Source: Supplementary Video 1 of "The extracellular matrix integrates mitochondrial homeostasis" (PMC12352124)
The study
The authors alter the extracellular matrix of human fibroblasts by overexpressing or knocking out TMEM2, a cell-surface enzyme that cuts hyaluronan, and test how the cells cope with different kinds of stress.

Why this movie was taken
It is one of three movies (Videos 1-3) cited with the growth assays in carbohydrate-free medium, a condition used to put stress on mitochondria. The three probably show wild-type, TMEM2-overexpressing and TMEM2-knockout fibroblasts, but the file has no descriptive caption, so the genotype here is not certain. Cells were followed with an Incucyte live-cell imager. The picture is a single grey transmitted-light panel with no fluorescent marker. The printed clock runs from 2 d 12 h to 5 d 20 h, probably about 4 h between distinct images; what time zero marks is not stated. Scale bar 400 µm; field 1.75 x 1.29 mm.

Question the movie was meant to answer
How do the number, shape and attachment of the fibroblasts change, if at all, over several days in this medium?

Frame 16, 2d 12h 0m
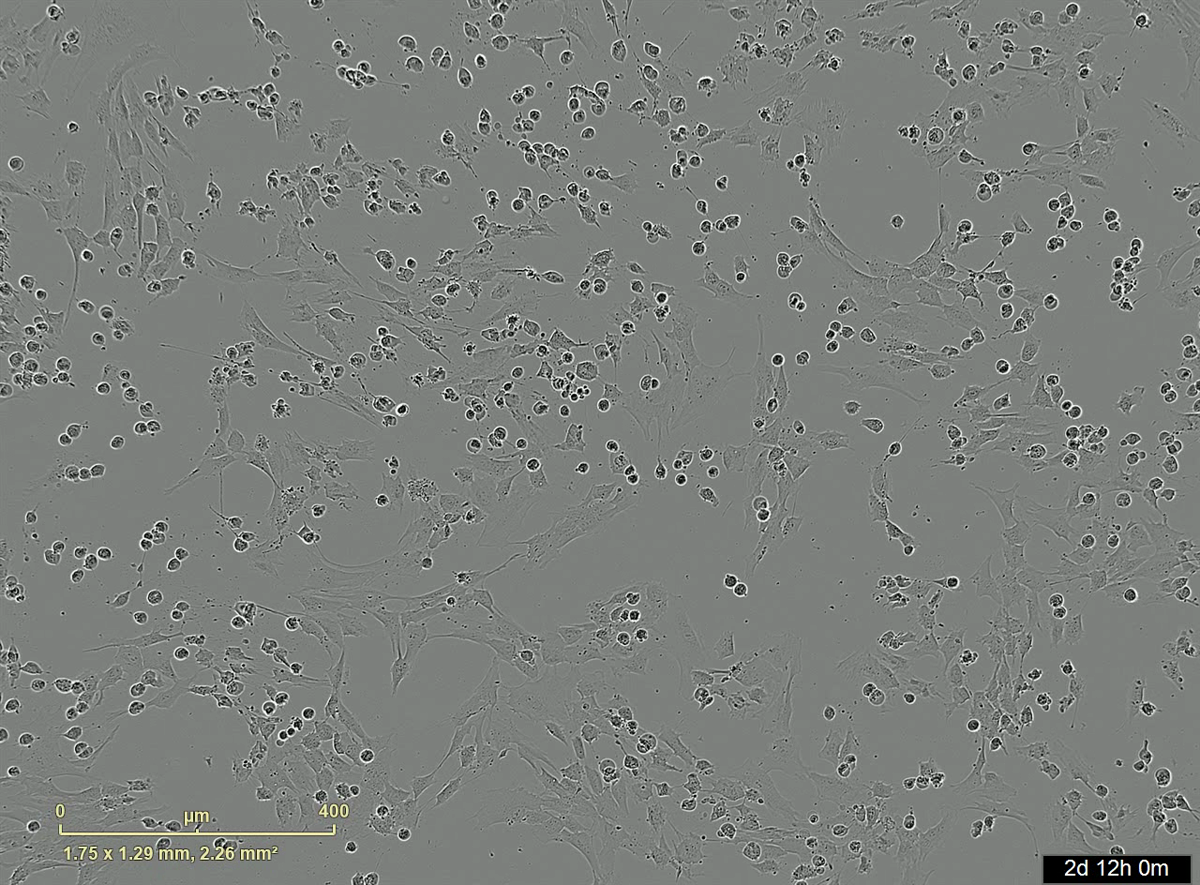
These human fibroblasts have just gone from a nearly confluent layer to mass detachment. Earlier in the recording they fill in the field for about two days as flat, aligned cells. At 2d 4h almost all are still spread; by 2d 8h patches have rounded, and 4 hours later several hundred rounded bodies cover the field. Fibroblasts normally grip the substrate through integrin adhesions, pull flat with actin stress fibres, and surround themselves with matrix that includes hyaluronan. TMEM2 is reported to cut hyaluronan at adhesion sites in tumour cells (PMC8042168), although its enzyme activity is disputed (PMC10276149). Without carbohydrate, cells must rely mainly on mitochondria burning glutamine and other non-sugar fuels. Two good days before an abrupt failure suggest a threshold, such as exhausted reserves, but a handling or medium change cannot be excluded. This movie's genotype is uncertain.

The population is now split. Some fibroblasts remain thin, spread or spindle-shaped, often in loose strands, so their adhesions and cytoskeleton still hold tension. Very many others are compact, refractile balls, and some are shrunken with bleb-like surfaces or lie among fragments. Mitotic cells also round up, but so many at once, alongside irregular bodies, points to widespread detachment and probably death. Angular, contracted cells with short tails look like fibroblasts losing their spread shape. Large areas of substrate are bare. Whether the round cells are dead, loosely attached or able to respread cannot yet be told.

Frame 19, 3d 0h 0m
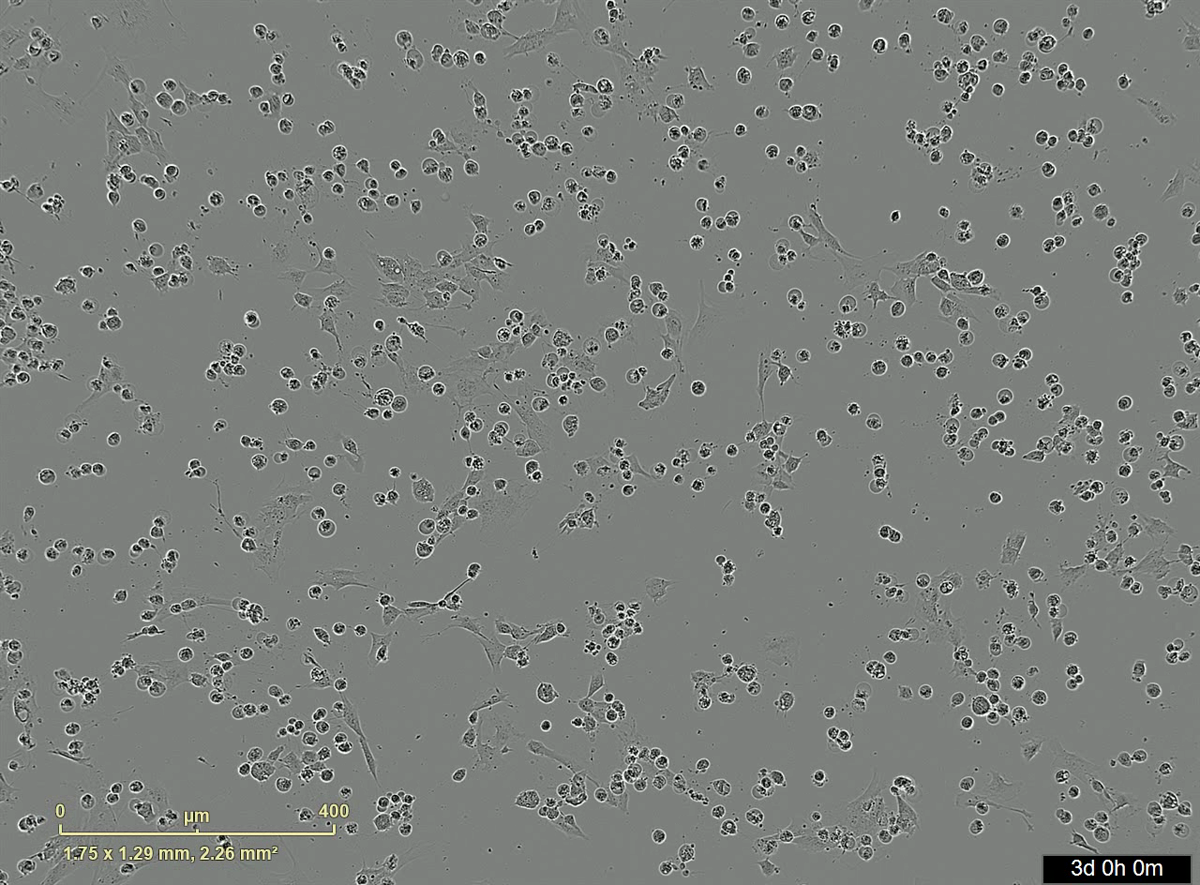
Fibroblasts are losing adhesion and collapsing across the whole field, so over these 12 hours the balance shifts from a mixed population to one mostly of rounded cells. The long, aligned strands come apart within about the first 4 hours, and the remaining spread cells then shorten into isolated angular bodies with trailing tails. One elongated group in the centre narrows, contracts to a single granular cell and ends as a knobbly remnant. Shrinkage with blebbing suggests an apoptosis-like death, while some round cells carrying a clear, blister-like dome may be swelling as their membranes fail; neither can be confirmed without a death marker.

Rounded cells accumulate with no obvious wave of respreading, which weakens mitosis or brief detachment as the main explanation. Probably, mitochondria cannot supply enough ATP to sustain adhesions and ion balance, and losing matrix contact may add a death signal. A minority still holds its spread shape, so cells differ in how long they tolerate the stress.

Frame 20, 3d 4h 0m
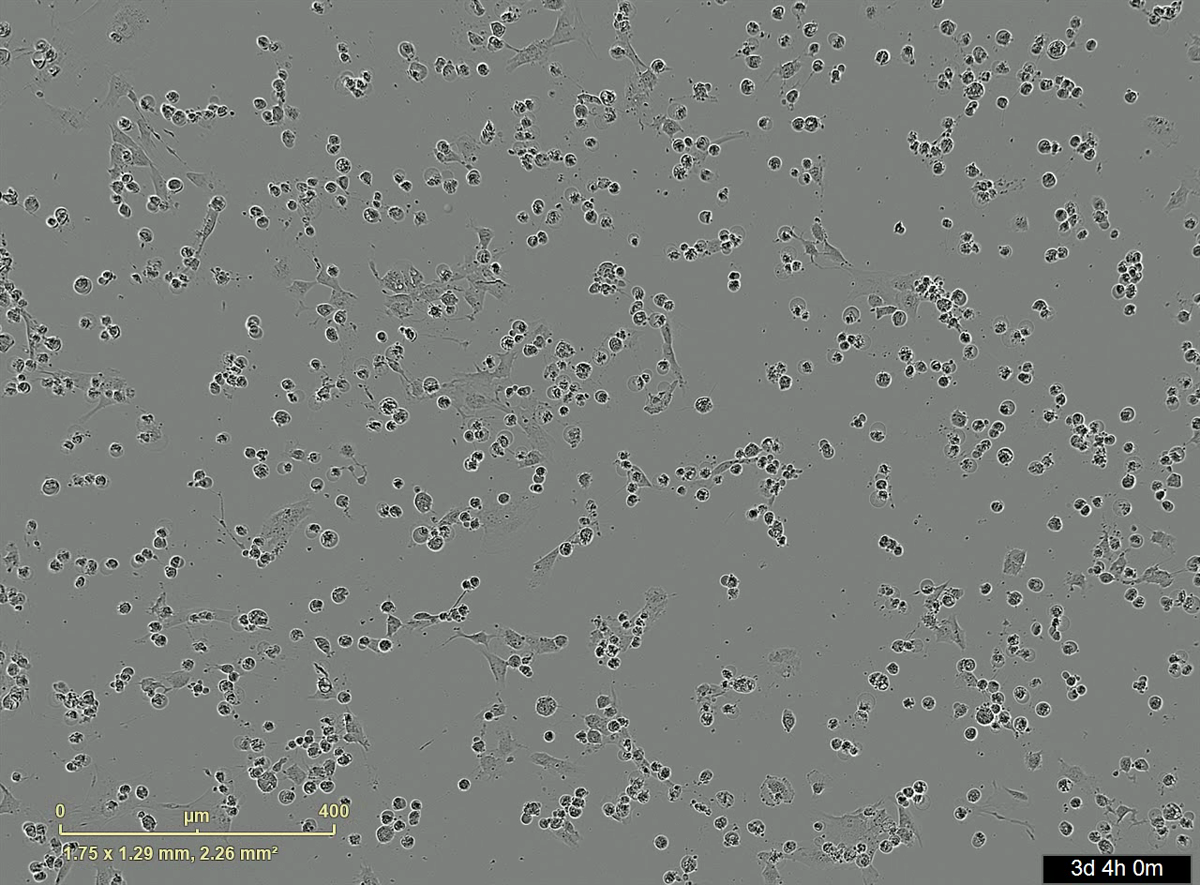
Fibroblasts that had still been holding on are now failing, and the change from a spread cell to a blebbing one takes no more than this 4-hour interval. In the right half, part of a spread, contacting group collapses into a knobbly cluster, while a faint, flat neighbour stays attached beside it. Below and to its left, angular cells likewise give way to rounded, fragmenting bodies. The spindle cell that stood above them may not share that fate: its old site is empty, but a similar spindle now lies among the bodies at the group's left side, so it probably crawled there. Neighbours therefore fail at different times, probably because their energy reserves or adhesion strength differ.

Cells that rounded earlier are changing too. Several that had little or no clear blister now carry a larger one, with dark, granular contents pushed to one side. This supports the earlier suggestion of swelling, probably secondary necrosis as ATP-dependent ion pumping and membrane integrity fail. Many round bodies stay near where they were, so the rounded count partly records dead cells that have not been cleared. Spread survivors persist elsewhere, and there is no clear recovery.

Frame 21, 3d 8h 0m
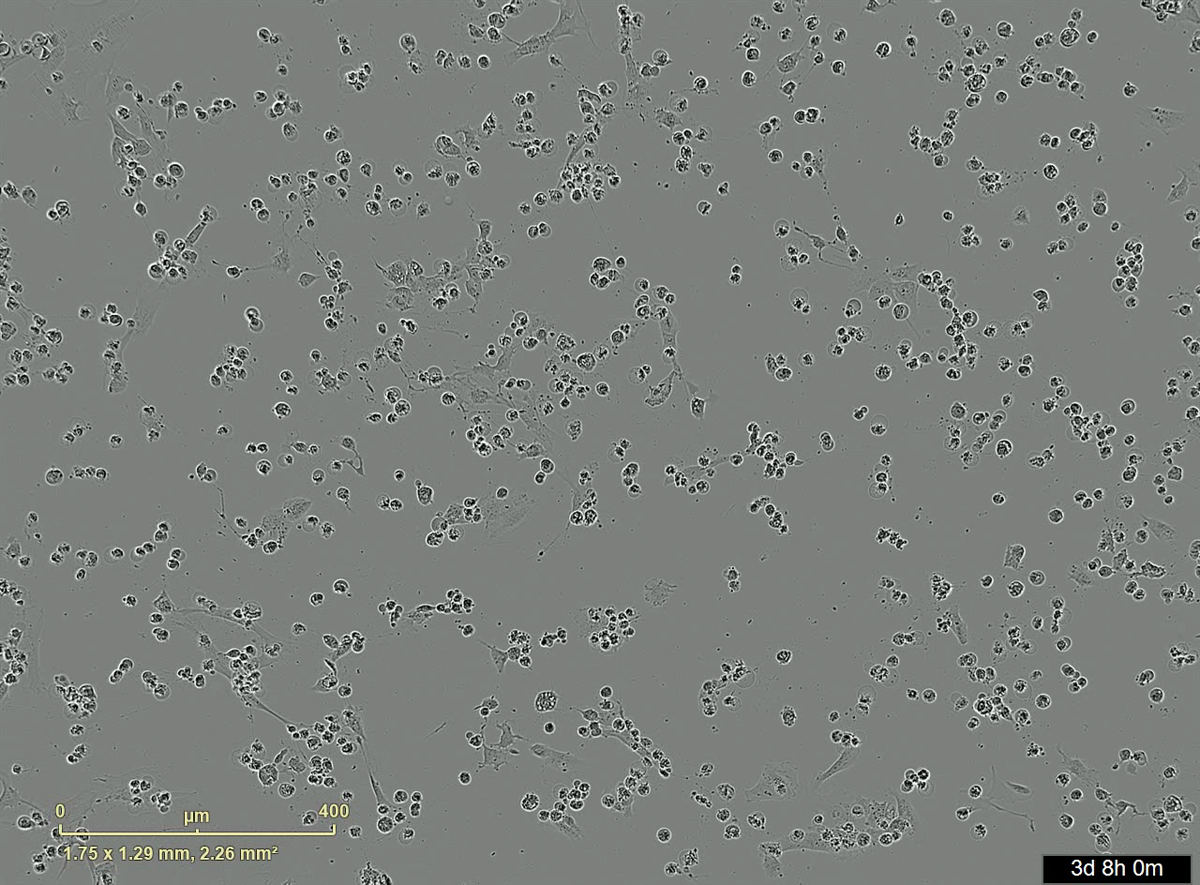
The surviving fibroblasts still crawl and pull, so at least some can fuel actin, myosin and adhesion turnover without sugar. On the left, a thin, flat cell carrying several rounded bodies swings from lying roughly sideways to lying lengthwise within 4 hours, with a broad, faint sheet at its upper end. Other long, thin cells appear among rounded bodies that are now packed into tighter groups, one in the upper middle and one at lower left. The survivors probably gather these bodies through sticky contacts or shared matrix; engulfment is possible, but cannot be seen here. This qualifies the earlier note: a cluster need not mark where its cells died.

Loss continues alongside this movement. A spread cell left of centre pulls in its long sheet, leaving a compact oval beside granular material, and a connected group in the lower middle breaks into mostly rounded bodies. Near the bottom, a ruffled cell looks flatter, but broad respreading is absent.

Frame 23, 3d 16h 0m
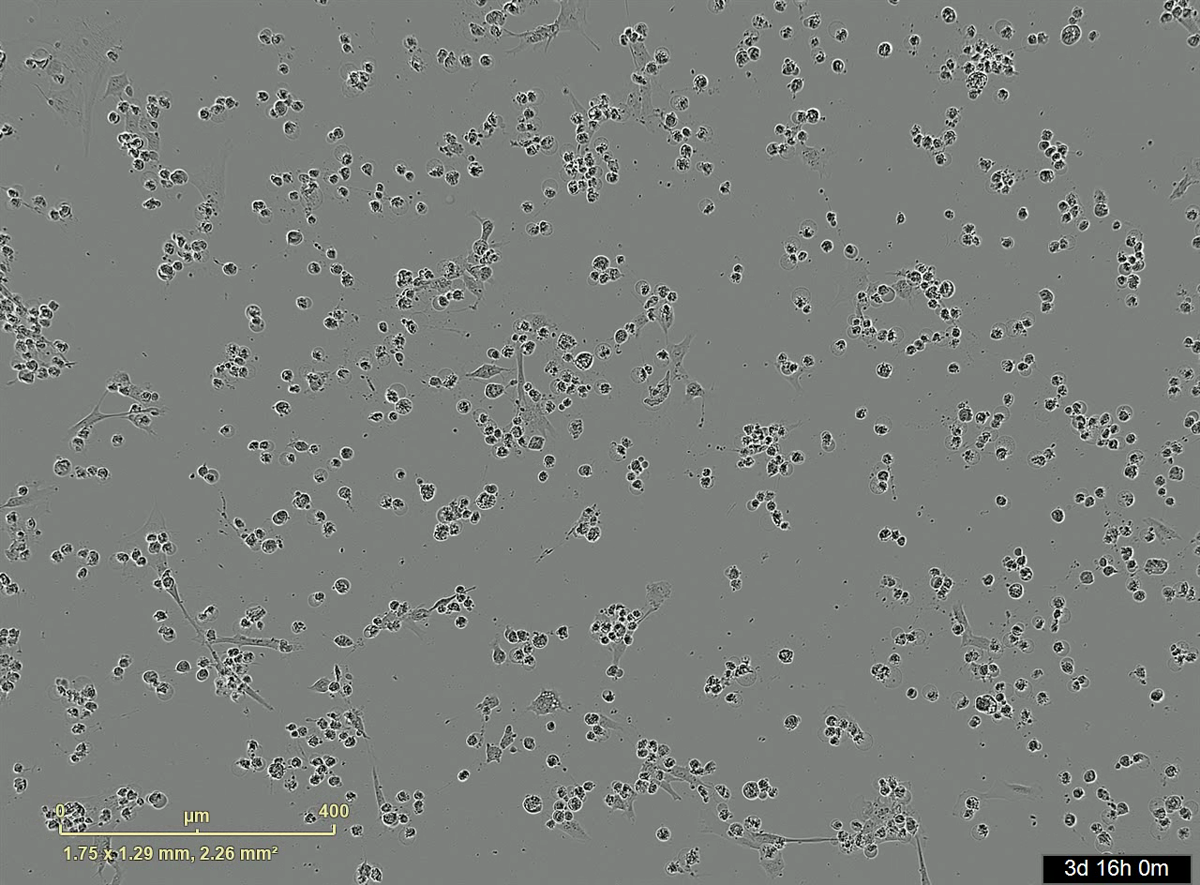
The fibroblasts that remain attached are still motile, and their traction keeps rearranging the dead-looking cells around them. The body-carrying cell on the left shifts roughly 80 µm in the first 4 hours, turning diagonal, then pulls out into a branched shape. In the lower left, a long cell spans from a small group of rounded bodies to a larger one and holds that link for 4 hours. Near the bottom, a broad ruffled group draws out into a taut process leading to a tighter cluster. Bodies also pack together at the upper right and left edge, supporting active gathering, although phagocytosis remains unproven.

Attrition continues: the granular cell left of centre rounds up within 4 hours, and the spread group above it collapses more slowly into knobbly bodies. One round, globule-filled cell in the lower middle becomes flatter and angular, perhaps a rare respreading. Survivors evidently still make enough ATP for contractility, probably from mitochondria, and scavenged debris might add fuel, but I see no population recovery.

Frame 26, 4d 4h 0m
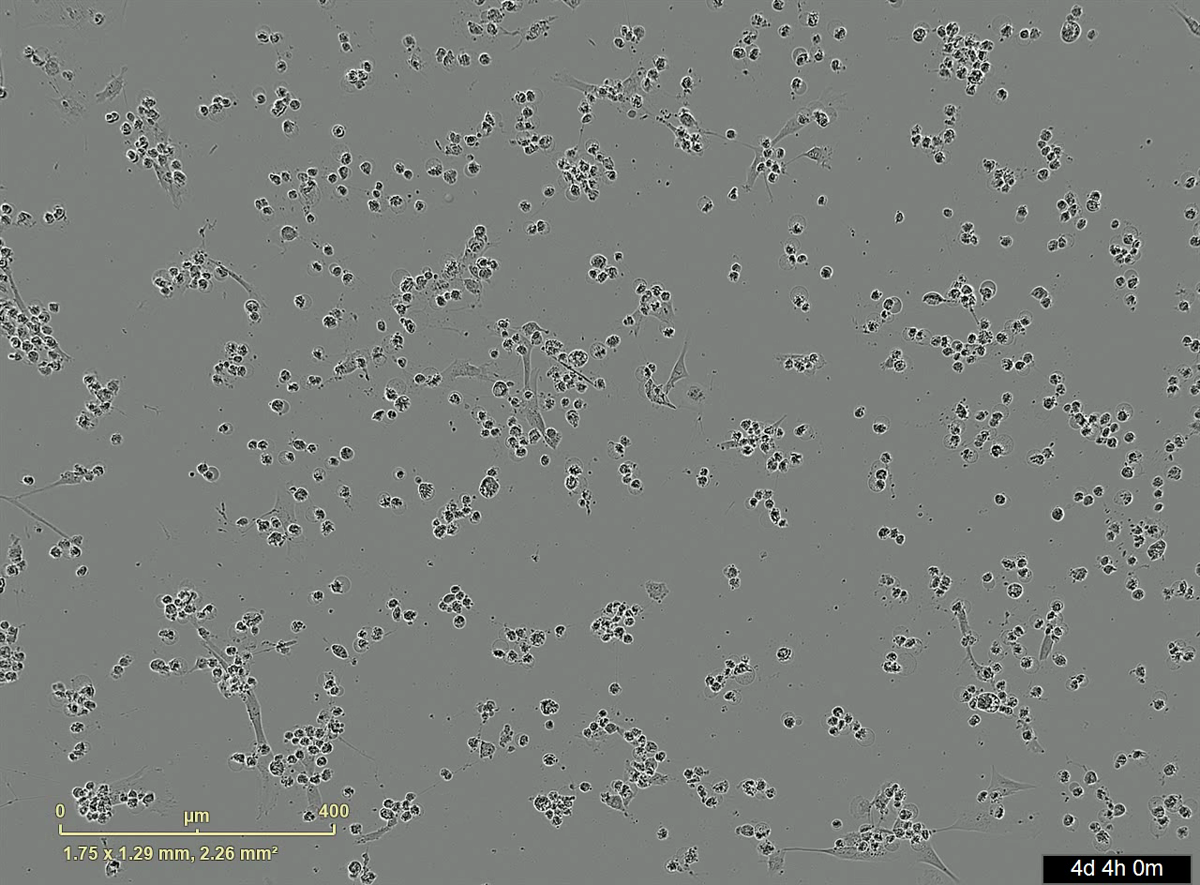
The surviving fibroblasts still have working adhesions and actomyosin, and they keep remaking tension-bearing links between clusters of dead-looking cells. Isolated rounded bodies mostly stay put for these 12 hours, while those touching a flat cell are dragged and packed. This supports active gathering over drift. At the left edge, a broad cell draws out into two thin arms, each reaching a cluster, and holds them for at least 4 hours. In the lower left, the linking cells reorganise toward another group below. The ruffled bottom group loses its taut process within 4 hours, then has a new long one by the end, so losing a process need not mean death.

The apparent rescue in the lower middle fails: the globule-filled cell that had flattened rounds up within 4 hours, puts out blebs and stays compact. Respreading there was only a pause. The branched body-carrying cell contracts, briefly spreads a flat sheet, then leaves a clump with no clear flat carrier; it may have collapsed, moved off or become hidden. The lower-middle strand also breaks into clusters. The survivors probably get enough mitochondrial ATP for motility, but the population is not visibly regrowing.

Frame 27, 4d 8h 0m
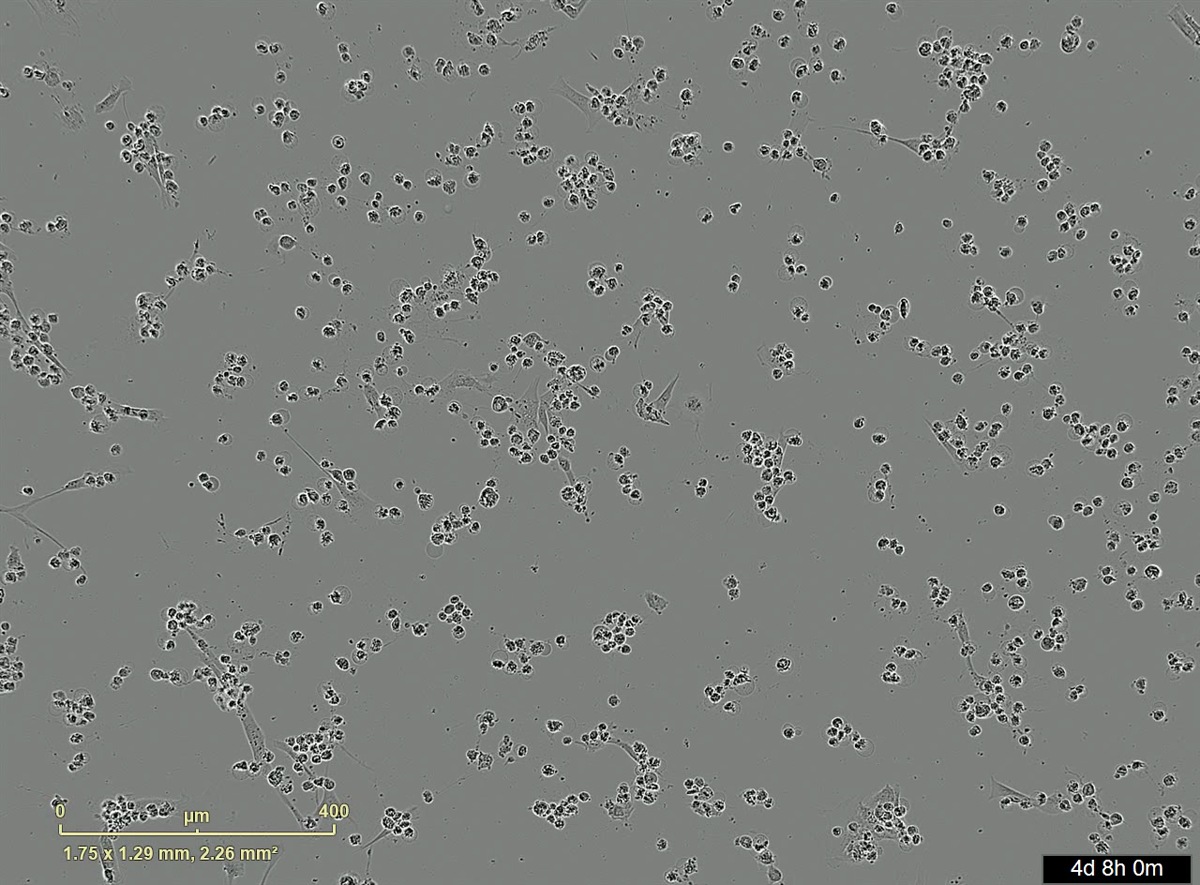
The surviving fibroblasts can still polarise and relocate, and they shed dead-looking cells as well as gather them. Left of centre, the faint sheet beneath a small group of rounded bodies disappears while those bodies stay put. About 100 µm up and to the right, a spindle cell now has a broad front and a long, thin tail, with other bodies against it. This is probably the same cell, and if so the bodies left behind had not been engulfed. Toward the left edge, the clump that had lost its visible carrier again has a flat cell stretching out of one side, so that cell was probably only contracted or hidden. In the upper right, spread cells likewise vanish from one cluster and a long cell appears beside the next. Loss of a flat carrier therefore need not mean death.

Contractility also reshapes the anchored groups. The ruffled bottom group has again pulled in its long processes, keeping broad sheets around its bodies, whereas the lower-left linking cell holds its span and the two-armed cell at the left edge barely changes. Survivors probably still get enough mitochondrial ATP for such polarity and traction, but rounded cells remain dominant, with no visible regrowth.

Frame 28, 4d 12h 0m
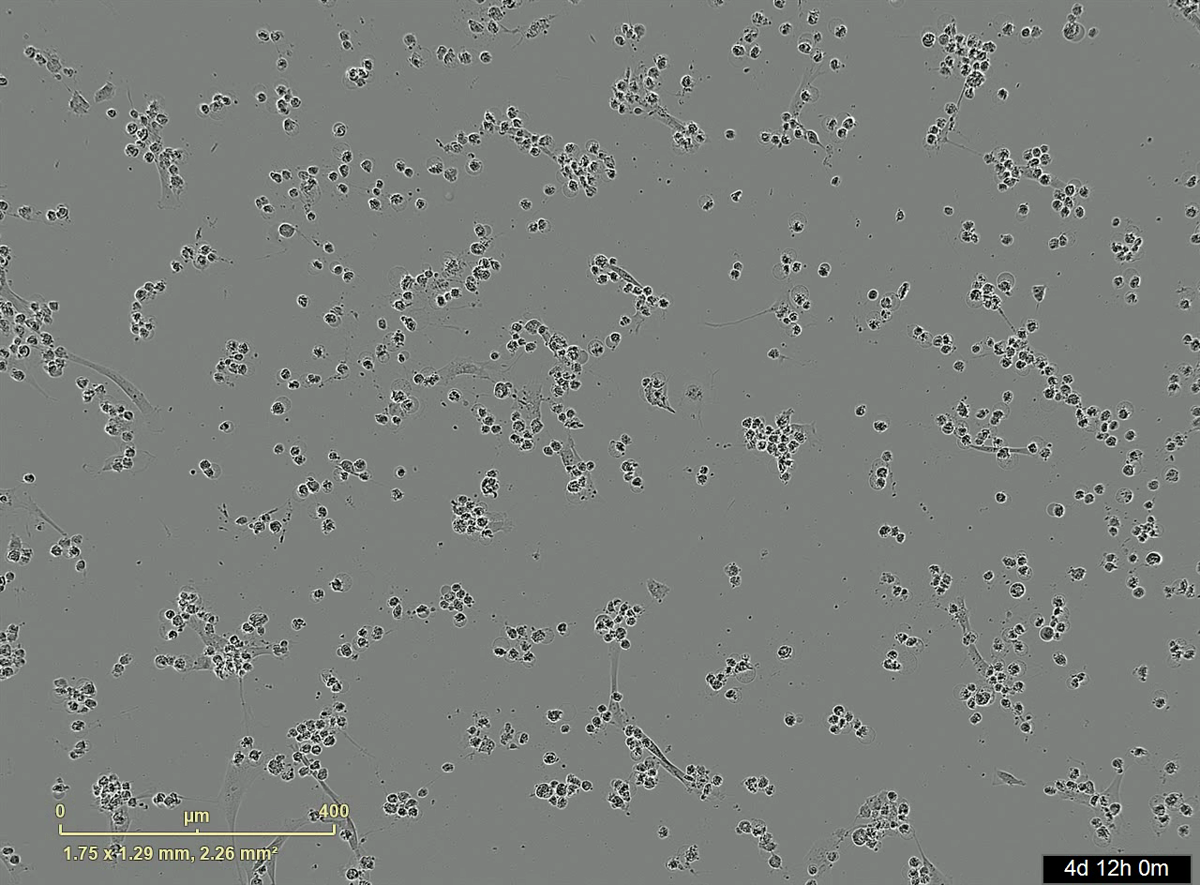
The surviving fibroblasts are still making new traction links as they give up old ones, so their adhesions and actomyosin keep turning over rather than simply failing. In the lower middle, a thin cell now spans roughly 100 µm from a ball of rounded cells to a taut chain below it. It runs along almost the same line as a fine thread that joined the ball to a single rounded body 4 hours earlier, probably a retraction fibre left by an earlier process, so the cell may be reusing an adhesive track. In the upper middle, another survivor stretches between two clusters that were apart 4 hours earlier.

The long-held lower-left bridge thins to a thread, while a faint flat cell lies near its lower end, which could be retraction or migration. The two-armed cell at the left edge loses its upper link. The long-tailed cell left of centre is gone, leaving its bodies behind; a sheet has appeared beside a tighter cluster about 200 µm away, possibly the same cell.

An angular central cell contracts into a compact, granular body, so attrition probably continues. Motility persists without sugar, but the population is not visibly regrowing.

